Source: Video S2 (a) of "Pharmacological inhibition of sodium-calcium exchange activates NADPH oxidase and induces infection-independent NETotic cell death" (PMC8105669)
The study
The authors treat neutrophils isolated from healthy human blood with amiloride and its analogues, and ask whether and how these drugs affect ion balance, reactive oxygen species and the release of neutrophil extracellular traps.

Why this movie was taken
To follow intracellular calcium in living neutrophils given the amiloride analogue MIA (75 µM final, added at time 0). The cells were also loaded with a sodium dye, CoroNa Green, shown in a separate movie. Here red is the calcium indicator Fura Red, which gets dimmer when calcium rises and brighter when it falls; blue is Hoechst 33342 in the nuclei. Single panel, glass-bottom dish, one image every 20 s, printed clock in min:s from 00:00 to 08:40. Scale bar 10 µm.

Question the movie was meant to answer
Does intracellular calcium change after the drug is added, and if so when, in which direction and in which cells?

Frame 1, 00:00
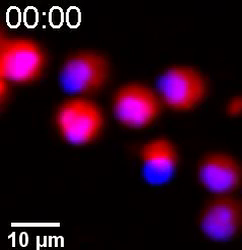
These are human blood neutrophils, short-lived cells that carry segmented nuclei and keep resting cytosolic calcium near 100 nM, roughly ten-thousandfold below the level outside. Calcium pumps in the plasma membrane and ER hold that gradient. The sodium-calcium exchanger links it to sodium, normally exporting calcium but able to import it when sodium builds up inside or the membrane depolarises. In neutrophils, a calcium rise can promote oxidant production and activate PAD4, which citrullinates histones and helps chromatin decondense into extracellular traps. MIA is best known for blocking sodium-proton exchange, but at 75 µM it probably also affects sodium-calcium exchange, so calcium could move in either direction.

At time 0 most cells look intact: they are rounded, about 8–9 µm across, retain Fura Red and carry compact, partly lobed Hoechst-stained chromatin, with no extracellular DNA. One smaller cell, about 6 µm across, is nearly filled by a single bright, round nucleus, so it may be a lymphocyte or a dying neutrophil and should not be read as a typical cell. Fura Red is strong in some cells and weak in their neighbours, which may reflect unequal dye loading, focus or resting calcium, so each cell must serve as its own baseline; dimming would suggest a calcium rise. Nuclei protrude beyond Fura Red in broadly the same direction, which suggests channel misalignment, but the offset ranges from about 0.5 to 2.5 µm, so off-centre nuclei or movement between exposures probably add to it.

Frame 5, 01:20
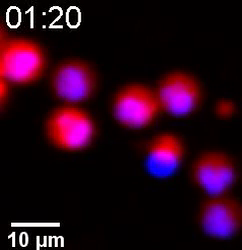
The neutrophils show no calcium change in the first 80 s. Relative to its own start, each cell keeps Fura Red within a few per cent, and the strongly and weakly loaded neighbours stay that way. A shared calcium rise should have dimmed them, so any effect of MIA on exchangers or pumps is still being buffered, is too small to detect, or has not begun because the drug has not yet mixed down to these cells. Transients shorter than 20 s could be missed, and saturated signal hides small shifts in the brightest cells. This steady stretch is also the closest thing the movie has to a baseline: it shows that imaging alone bleaches Fura Red very little at this frame rate.

The cells remain rounded and mostly drift or turn rather than crawl, which suggests loose attachment. One of the lower-right pair now presents a two-lobed nucleus, probably by rotating, and chromatin everywhere stays compact, with no sign of trap formation.

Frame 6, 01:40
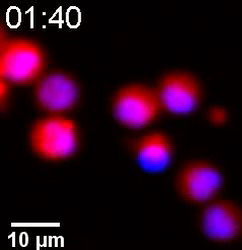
The neutrophils still show no shared calcium response 100 s after drug addition. Fura Red stays strong in the brightly loaded cells and weak in their dim neighbours, and the small differences are within frame-to-frame variation, so any effect of MIA on calcium handling remains undetectable here.

The main change is mechanical. The touching pair at the left shifts about 3.5 µm as a unit, while a cell at the lower right moves a similar distance in the same direction, swinging around its nearly stationary neighbour. About 10 µm/min is within neutrophil crawling speed, but these cells stay round and move in parallel, and the small fragment, which has no Hoechst-stained nucleus, drifts roughly the same way. Fluid flow probably carries weakly attached cells past anchored ones, with contacts holding pairs together.

In the swinging cell the two-lobed nucleus turns, supporting rotation, and its lag behind the movement also fits displacement between exposures. Chromatin stays compact, with no trap release.

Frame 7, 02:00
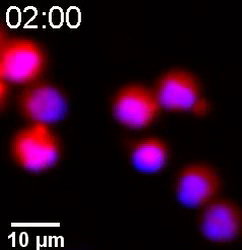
The neutrophils still show no clear shared calcium response at 2 min: Fura Red is lower by only a few per cent in some cells, within frame-to-frame variation. The Hoechst channel, however, rises for the first time, by about 8% overall, with a slightly broader signal in nearly every cell. So small a step could be focus or dye uptake, but its timing during the movement makes arrival of newly mixed medium a reasonable guess.

The left pair again travels about 4 µm as a unit, while anchored cells hardly move. The nucleus-free fragment drifts about 3 µm and reaches the upper-right cell, so passive transport remains likely, although its path is not parallel to the pair's. The brighter cell of the pair now meets its neighbour through a tapered, nucleus-free patch of cytoplasm. This is probably a contact pulled taut or a small protrusion; Fura Red stays strong there, with no sign of a local calcium rise, though saturation could hide one.

That cell's nucleus now looks notched opposite the taper, probably because its lobes have turned or shifted. The nucleus of the upper lower-right cell also swings to the other side, supporting rotation. Chromatin remains compact.

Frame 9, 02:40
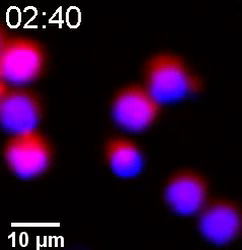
The cells now respond together. Between 02:00 and 02:40 Fura Red dims by about 6–14% in the central, upper-right, smaller and lower-right cells, and the saturated cores of the two brightest left cells shrink, so even these are losing signal; only the dim left cell changes little. This is the direction expected for a calcium rise. Bleaching is unlikely, because the signal was almost flat for the first 100 s under the same imaging.

At the same time the Hoechst channel brightens by about 45% and spreads from the lobed nuclei to fill the round cell outlines, and it appears faintly in the nucleus-free fragment. Chromatin swelling would not reach a fragment that showed no Hoechst signal before. The likelier cause is MIA entering the cytoplasm: its close relatives EIPA and HMA fluoresce when excited at 340–400 nm and accumulate in cells [PMC7118118]. Extra Hoechst uptake could add to it. The lobes become hidden rather than demonstrably lost.

The change follows the strongest drift of the movie so far, so flow probably carried the drug to these cells. The dim left cell travels 5–6 µm to reach its upper-left neighbour, the upper-right cell pivots around the anchored central cell with the fragment, and the smaller cell jumps over 3 µm in the last 20 s with Fura Red leading, which supports movement between exposures. The taper on the bright left cell shortens. No DNA spreads outside the cells.

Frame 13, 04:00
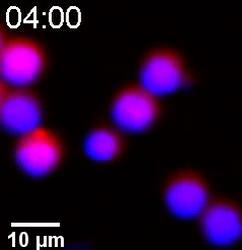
The calcium-type response continues in every cell. From 02:40 to 04:00 Fura Red falls a further 5–10% in most of them, bringing the central, upper-right and lower-right cells about 20% below their level at 01:40. The two brightest left cells fall too: their saturated cores shrink by more than half. The smaller, round-nucleus cell loses most, about a quarter in this interval. A fall over tens of seconds in all cells fits altered exchange or pumping better than a brief release from stores. Dye leakage, acidification after sodium-proton exchange is blocked, or quenching by the drug could still lower a single-wavelength dye.

The drug-like signal that entered the cells nearly levels off after about 03:20, although its brightest parts are saturated, while Fura Red keeps falling, so simple quenching by that signal would not easily explain the whole decline. With the cytoplasm filled, nuclear rounding cannot be judged; no DNA spreads outside.

Drift subsides in most cells. The smaller cell travels about 5–6 µm, then nearly stops, and the offset between its two signals shrinks as it slows, again supporting movement between exposures. The bright lower-left cell pivots on its tapered contact, which still retains strong Fura Red.

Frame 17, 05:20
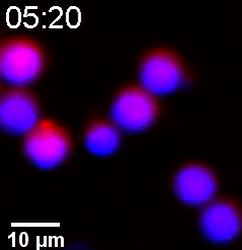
Fura Red is still falling, but more slowly and less evenly, so any calcium rise is not fully balanced. From 04:00 to 05:20 the central, upper-right, dim left and both bright left cells lose another 5–8%, and the last saturated signal disappears from the bright lower-left cell. The lower-right pair stays within about 2%, so in those two cells export, buffering or store uptake may be matching entry for now. Slower dye loss would look similar.

The smaller cell keeps losing signal, about 16% over the interval. Fura Red beyond its nucleus reappears at 04:40 as the cell jumps, but its peak does not recover, so this rim reports changing overlap between the two signals rather than falling calcium.

That cell swings back and forth by up to about 3 µm and ends about 2 µm from where it began, which argues against directed crawling. The bright lower-left cell shifts about 2 µm around its persistent tapered contact, and the upper cell of the lower-right pair pivots about 2.5 µm around its neighbour. No DNA spreads outside the cells.

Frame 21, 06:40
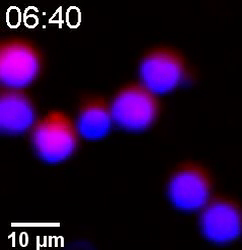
The calcium-type decline goes on. From 05:20 to 06:40 Fura Red falls about 5–10% in nearly every cell: the central, upper-right, dim left and upper-left cells all lose signal, and the lower-right pair, level before, resumes its fall. No cell remains saturated, so the brightest cells now report their losses properly. A shared, gradual fall with no recovery fits calcium entry continuing to outpace export, or steady loss of usable dye; it does not look like a transient that has been cleared.

The smaller cell changes less than before, about 5%, while its Hoechst-channel signal still creeps up, so its shift in balance comes partly from that channel.

Contacts still guide movement. The smaller cell swings about 4 µm, mostly after 06:00, staying close to the central cell as it nears the bright cell. The bright cell moves about 2 µm and partly separates from its dim neighbour. Its Fura Red-rich taper now points away from that neighbour, so it is probably nucleus-free cytoplasm or a protrusion rather than a stretched contact.

No DNA spreads outside the cells.

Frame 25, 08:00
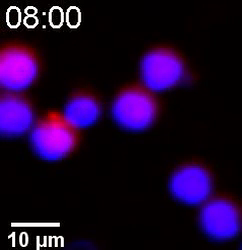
One neutrophil breaks from the slow common course. The upper cell of the lower-right pair loses about 15% of its Fura Red between 07:20 and 07:40 and 23% by 08:00, evenly across the cell, while its touching partner falls only about 5%. A leak, focus shift or lysis should also have dropped the sodium dye in that cell, yet the companion CoroNa movie of the same cells shows no matching step. A faster calcium entry or store release in this single cell is therefore the best reading, and it does not pass visibly to its neighbour.

The others continue gradually: the central cell loses about 8%, the upper-left about 12%, and the dim left, upper-right and bright lower-left cells roughly 3–5%. The smaller cell falls about 17%.

The smaller cell leaves the central cell and moves about 3 µm, fastest between 07:20 and 07:40, meeting the bright cell by 08:00. It stays round, so weak adhesion and passive transport remain likely. The bright cell keeps its Fura Red-rich taper, now narrower, and shows no calcium step on contact.

No DNA spreads outside the cells.

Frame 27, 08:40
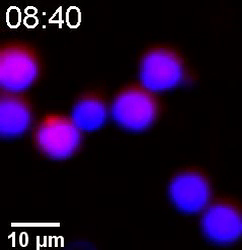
The slow loss of Fura Red continues to the end without a new event. The cell that dropped suddenly keeps falling, by about another 11%, as does the smaller cell, while its partner and the two bright left cells lose about 4–6%, continuing a decline already under way rather than starting a late one. The central and upper-right cells are nearly level. The bright cell's signal covers its nucleus more evenly, yet its peak is lower, so changing overlap alone does not explain its loss.

The bright and smaller cells stay in contact and shift only about 1 µm. The dim left cell lies slightly farther from the bright one. The Fura Red-rich taper shortens and shifts around the bright cell, consistent with rotation or partial retraction.

By 08:40 most cells have lost roughly a third of the Fura Red they had at 01:40, the suddenly responding cell about half, and the smaller cell more. No cell regains signal, so falling calcium is not supported. No DNA has spread outside the cells; any trap release would come later.

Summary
Neutrophils keep resting cytosolic calcium far below the outside level using pumps, stores and sodium-calcium exchange. MIA could disturb that balance by blocking sodium-proton exchange and, at 75 µM, probably other transporters. For 100 s Fura Red was flat. Then, as a burst of drift moved the cells, two changes began together between about 02:00 and 02:40. The Hoechst channel brightened and spread through the cytoplasm, most likely because fluorescent MIA entered, and Fura Red began to fall in nearly all cells. The drug-like signal almost levelled off after 03:20, but Fura Red fell gradually to 08:40, to roughly two thirds of its 01:40 level in most cells. One cell of the lower-right pair dropped faster after 07:20 and ended near half. The smaller, round-nucleus cell lost most.

Weakly attached cells drifted, pivoted and changed contacts without clear directed crawling. No DNA appeared outside the cells, so no trap release is visible by 08:40; nuclear shape cannot be judged once the cytoplasm is filled.

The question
Yes, with limits. Fura Red falls, the direction expected for rising calcium, in all cells from about 02:00–02:40, slowly and without recovery. In the companion movie that appears to be the vehicle control it falls only about 10% over the whole time, and in the apparent ionomycin movie it falls about a quarter within 20 s, so the dye can report a rise and bleaching explains little here. The likely EIPA movie falls by nearly half. CoroNa also halves in these same cells. Sodium falling while calcium rises would fit exchange in reverse, as reported in neutrophils given PMA or smoke extract [PMC13111594], but dye loss, acidification or quenching could lower both dyes. No cell shows evidence of falling calcium. Movie identities are inferred from order and content.

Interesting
1. The Hoechst channel nearly doubles, fills whole cells and lights up a fragment that had none. The likely EIPA movie shows a similar, smaller rise; the likely vehicle movie keeps lobed nuclei. Related amilorides fluoresce in this range [PMC7118118]. Confidence that this is mainly drug rather than chromatin loosening is fairly high. Test with MIA without Hoechst and a far-red DNA dye.

2. The upper lower-right cell loses 15% of its Fura Red in 20 s (07:20–07:40) with no step in CoroNa, which suggests a calcium event in that cell alone. Confidence is moderate. Test with ratiometric Fura Red, calcium-free medium and store depletion.

3. The smaller cell has a single round nucleus, little CoroNa and the largest Fura Red loss. It may be a lymphocyte or a dying neutrophil; confidence in its identity is low. Test with lineage and annexin V labels.

